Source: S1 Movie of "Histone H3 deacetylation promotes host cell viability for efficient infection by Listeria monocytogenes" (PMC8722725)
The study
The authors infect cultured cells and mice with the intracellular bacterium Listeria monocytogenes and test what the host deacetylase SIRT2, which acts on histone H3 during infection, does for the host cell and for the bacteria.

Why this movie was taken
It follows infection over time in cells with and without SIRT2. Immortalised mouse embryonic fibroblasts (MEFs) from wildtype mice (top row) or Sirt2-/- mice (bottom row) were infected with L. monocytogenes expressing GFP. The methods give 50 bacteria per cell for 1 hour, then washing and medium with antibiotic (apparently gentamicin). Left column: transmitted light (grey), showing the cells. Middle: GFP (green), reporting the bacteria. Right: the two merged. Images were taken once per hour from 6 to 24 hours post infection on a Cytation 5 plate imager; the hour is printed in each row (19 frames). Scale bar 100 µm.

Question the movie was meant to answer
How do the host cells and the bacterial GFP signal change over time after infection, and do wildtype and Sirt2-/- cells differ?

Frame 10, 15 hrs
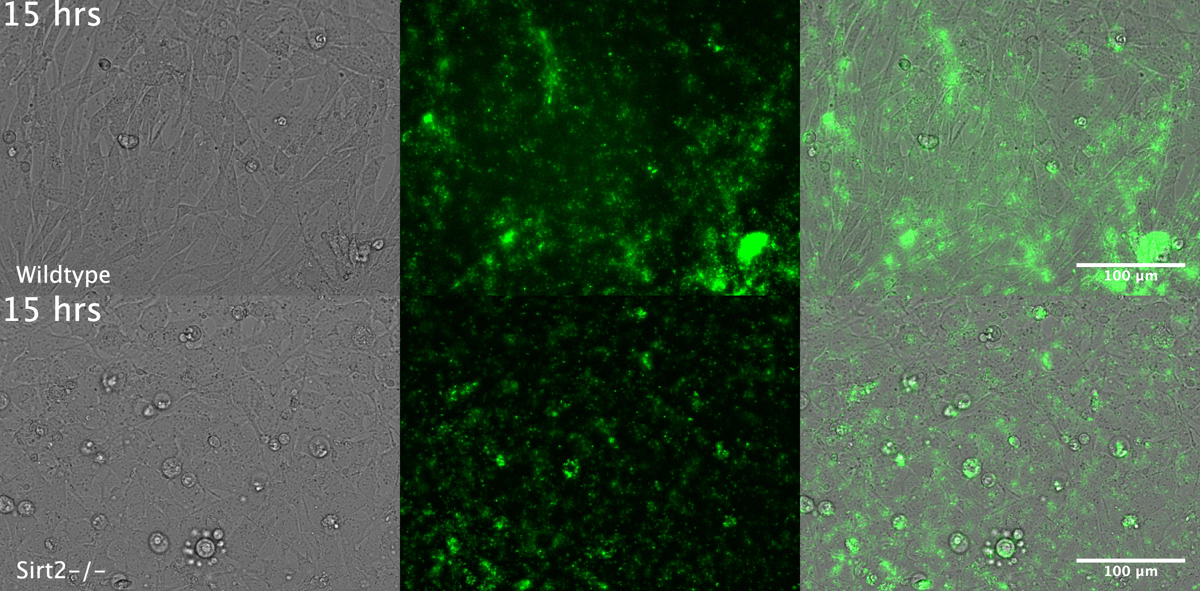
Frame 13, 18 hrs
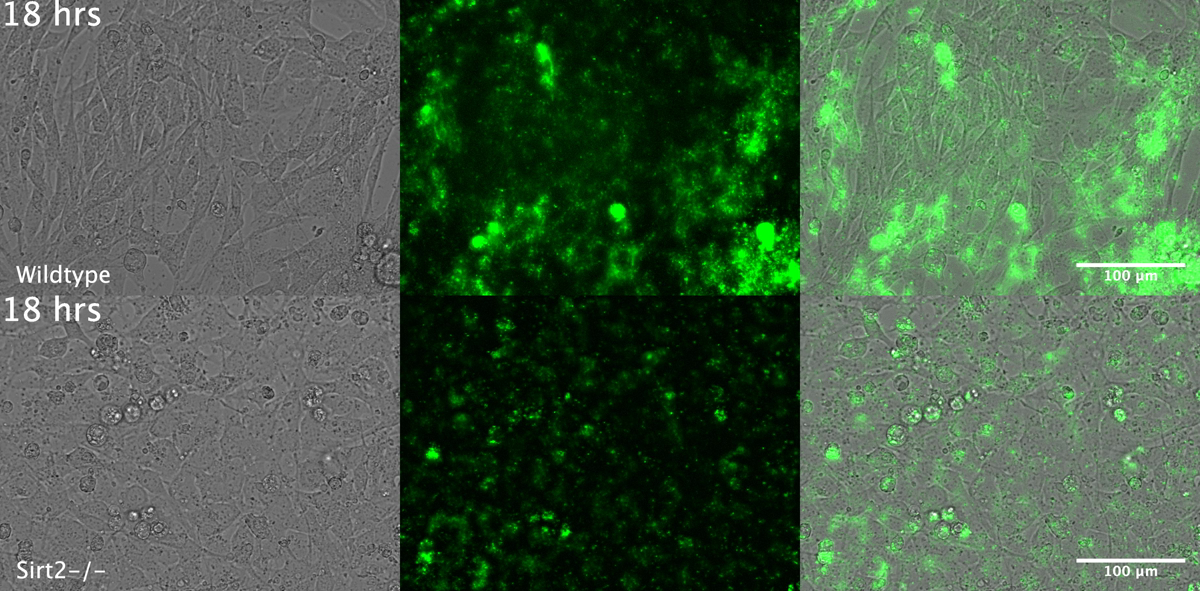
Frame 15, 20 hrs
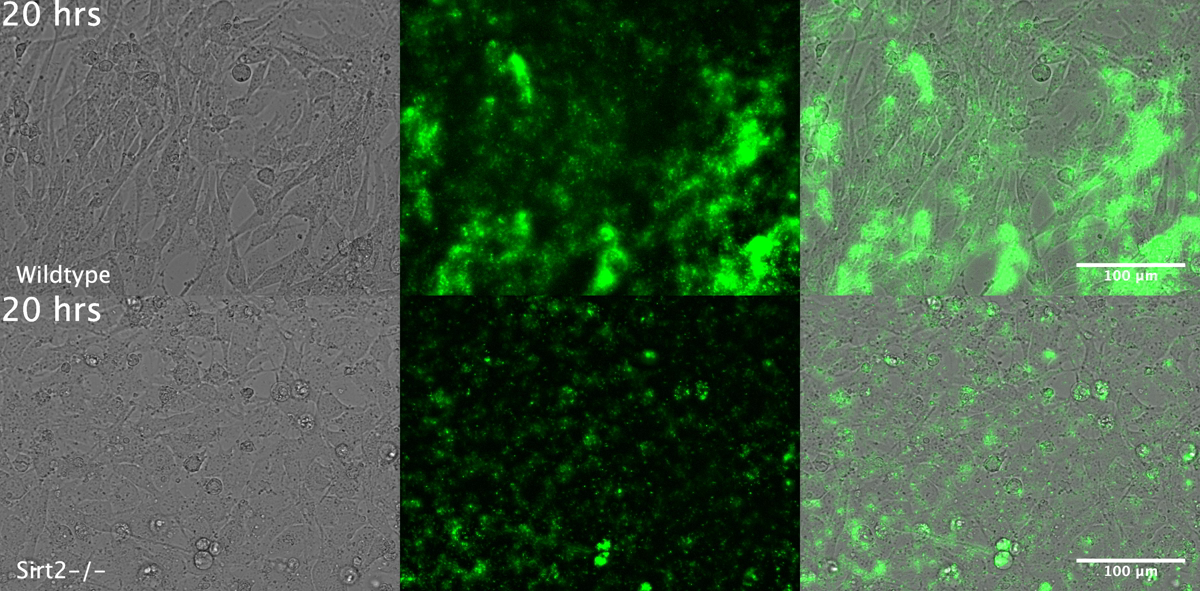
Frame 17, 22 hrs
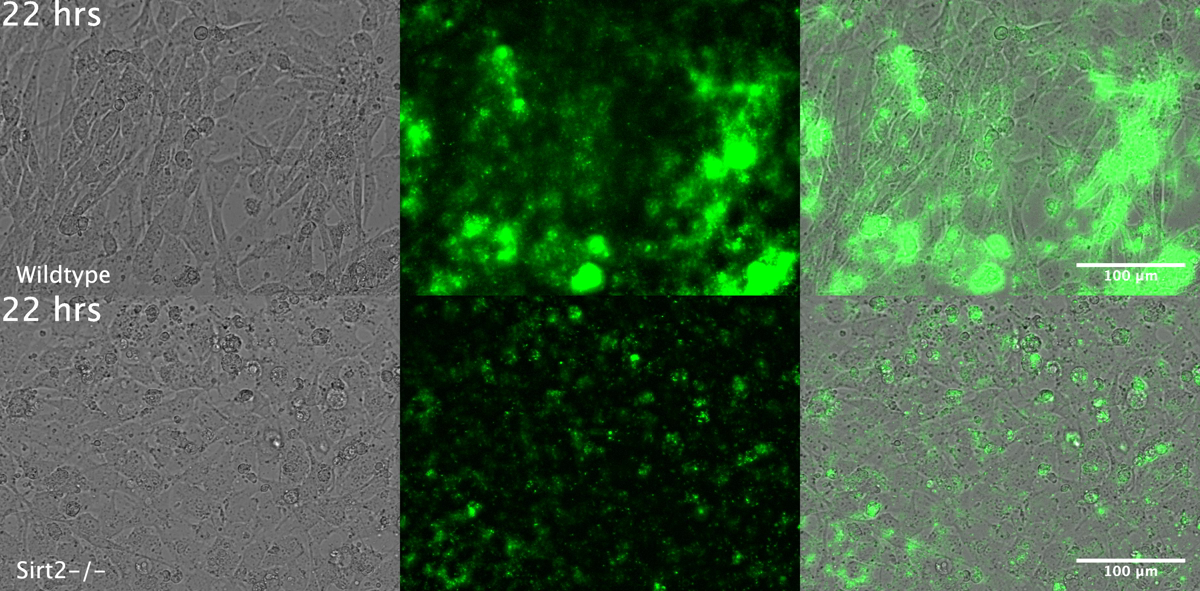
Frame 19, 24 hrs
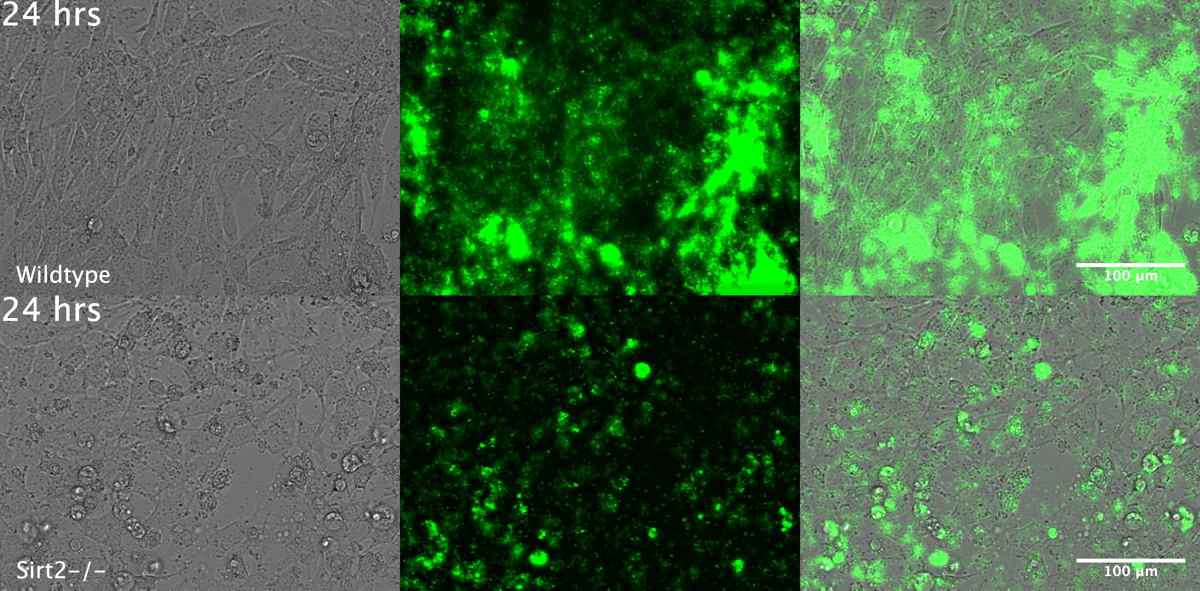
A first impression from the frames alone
A second large focus grows where an overloaded fibroblast had pulled away. Seen: the GFP-packed bulb at 14 hours is gone at 15, and the compact mass lies roughly 70 µm away. Puncta stay near the bulb's old position, brighten from 16-18 hours and become the core of the broad band by 24 hours. Inference: before or during retraction the host may have passed bacteria to attached neighbours, so loss of the host did not end the local infection. Puncta were already near this site by 10-12 hours, so founders from other cells are also possible. The notes treat the retraction and the later band separately.

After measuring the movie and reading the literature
Bacteria beside a collapsed cell keep growing
After one fibroblast packed with Listeria disappeared from its place, a bright patch of bacteria grew about one cell-width away, next to an infected area that was already there, and this single event cannot show whether the departing cell had handed any bacteria on.

What this movie cannot do comes first: there is one event, hourly frames and no membrane label or marked bacteria, so the origin of the second focus cannot be established. Tracking it backwards did no better than random positions.

In the wildtype layer, a fibroblast packed with GFP-Listeria forms a bright bulb on a stalk at 13-14 h. By 15 h both are gone, and a bright mass coincides with a clump of rounded cells about 75 µm away. The first reader proposed that bacteria near the bulb's old place grew into a second focus, perhaps handed on before the cell left.

The growth is real but displaced. The focus peaks 16-21 µm above the bulb centre at 15-19 h and 26-32 µm later. The bulb's own footprint drops to an ordinary level until about 20 h, and mid-stalk goes dark, so no conspicuous residue stayed in place.

The focus also has a history. A patch of dispersed puncta lay up and to the left from 10-13 h. By 14 h, with the bulb still fixed, its signal reached directly above the bulb, and the focus grew in that strip. Its edge had wandered by similar amounts earlier, so I do not claim directed migration. Whether this is one cell or several is untested.

Does departure matter? Evidence is mixed. The focus doubled in about 2.6 h at 15-19 h, and 7 of 17 foci were slower, which is ordinary. About 7 of 19 foci were sustained with no compact bright object nearby. Against my reading, all 7 brightest foci had one nearby, partly because bright foci meet the same threshold; growth round the bulb site exceeded 98% of 60 brightness-matched places; and at 14 h the strip nearest the bulb was brighter than the cloud behind it, which did not dim. Four vanished bright objects could be compared, but three share this neighbourhood and the fourth was unremarkable.

The paper reports whole-field GFP and the death of Sirt2-deficient cells. Its S1D stills show the streak and cloud at 12 h and the band later, without comment. The strain is wildtype EGD with GFP, so ordinary spread was possible. The nearest paper, PMC6363384, describes spread and simulates host removal; what is left as new is at most one uncertain fibroblast example.

I favour continued growth of an already infected neighbouring area (about 60%), with transfer before departure at about 25%. Late brightness is clipped, so the band's final breadth is exaggerated.

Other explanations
(1) Hand-off by ordinary Listeria spread before departure. For: contact and a brighter strip at 14 h, 98th-percentile growth round the site, and a wildtype EGD GFP strain able to spread (strain from S1 Table; ability is established knowledge). Against: the cloud predates contact, growth rate is ordinary, no transfer is visible. About 25%, possibly mixed with the best explanation.
(2) Bacteria left in place at retraction. For: residue of 32 at 15 h. Against: that is the 70th percentile of the field, mid-stalk falls to 8 and the growth is displaced. About 5%.
(3) Founders from another shed cell, such as the bright object seen only at 13 h at (67, 361). For: growth round it is at the 100th percentile, though that ring lies by the same growing band. Against: its own footprint returns to 4 at 14 h. About 5%.
(4) Drift, focus or clipping. Drift was corrected; 18-24 h brightness is clipped and frames 17-18 look softer, but the rise at 14-17 h is below clipping. About 5%.
'Retracted' is itself inferred from hourly frames: rounded cells lie at the destination at 14 h and a clump coincides with the GFP mass at 15 h.

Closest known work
PMC6363384 (opened, passages), nearest: Listeria spreads from donor to adjacent or non-adjacent recipients in MDCK monolayers, and simulations remove the central host to ask whether earlier spread keeps infection alive. Same: local infection outlasting loss of a host. Differs: epithelium, simulated removal. Left as new: at most one uncertain live example in fibroblasts.
PMC11838505 (preprint, opened, passages): foci grow from one host by rounds of spread, which avoids nutrient limits. Same: foci sustained by spread. Differs: no departing host.
PMC4786427 (not opened, search result): trogocytosis moves Francisella and Salmonella into macrophages. Differs: recipient and bacterium.
PMC9257086 (not opened, search result): model of extrusion of infected epithelial cells. Differs: forces, not what stays behind.

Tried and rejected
Backward template tracking: best correlations 0.62-0.67 against a random-location 95% null of 0.62-0.66, and below or near the null with the bulb excluded, so no lineage is claimed. Transmitted-light phase correlation gave nonsense shifts before frame 9; GFP correlation was used. GFP before and after retraction was not used as a mass balance because of clipping. An 'advancing edge' as evidence of migration was weakened: earlier steps are as large. Association of vanished bright objects with later growth could not be tested properly: four objects, not independent. The Sirt2-/- row was not measured, so nothing is claimed about it.

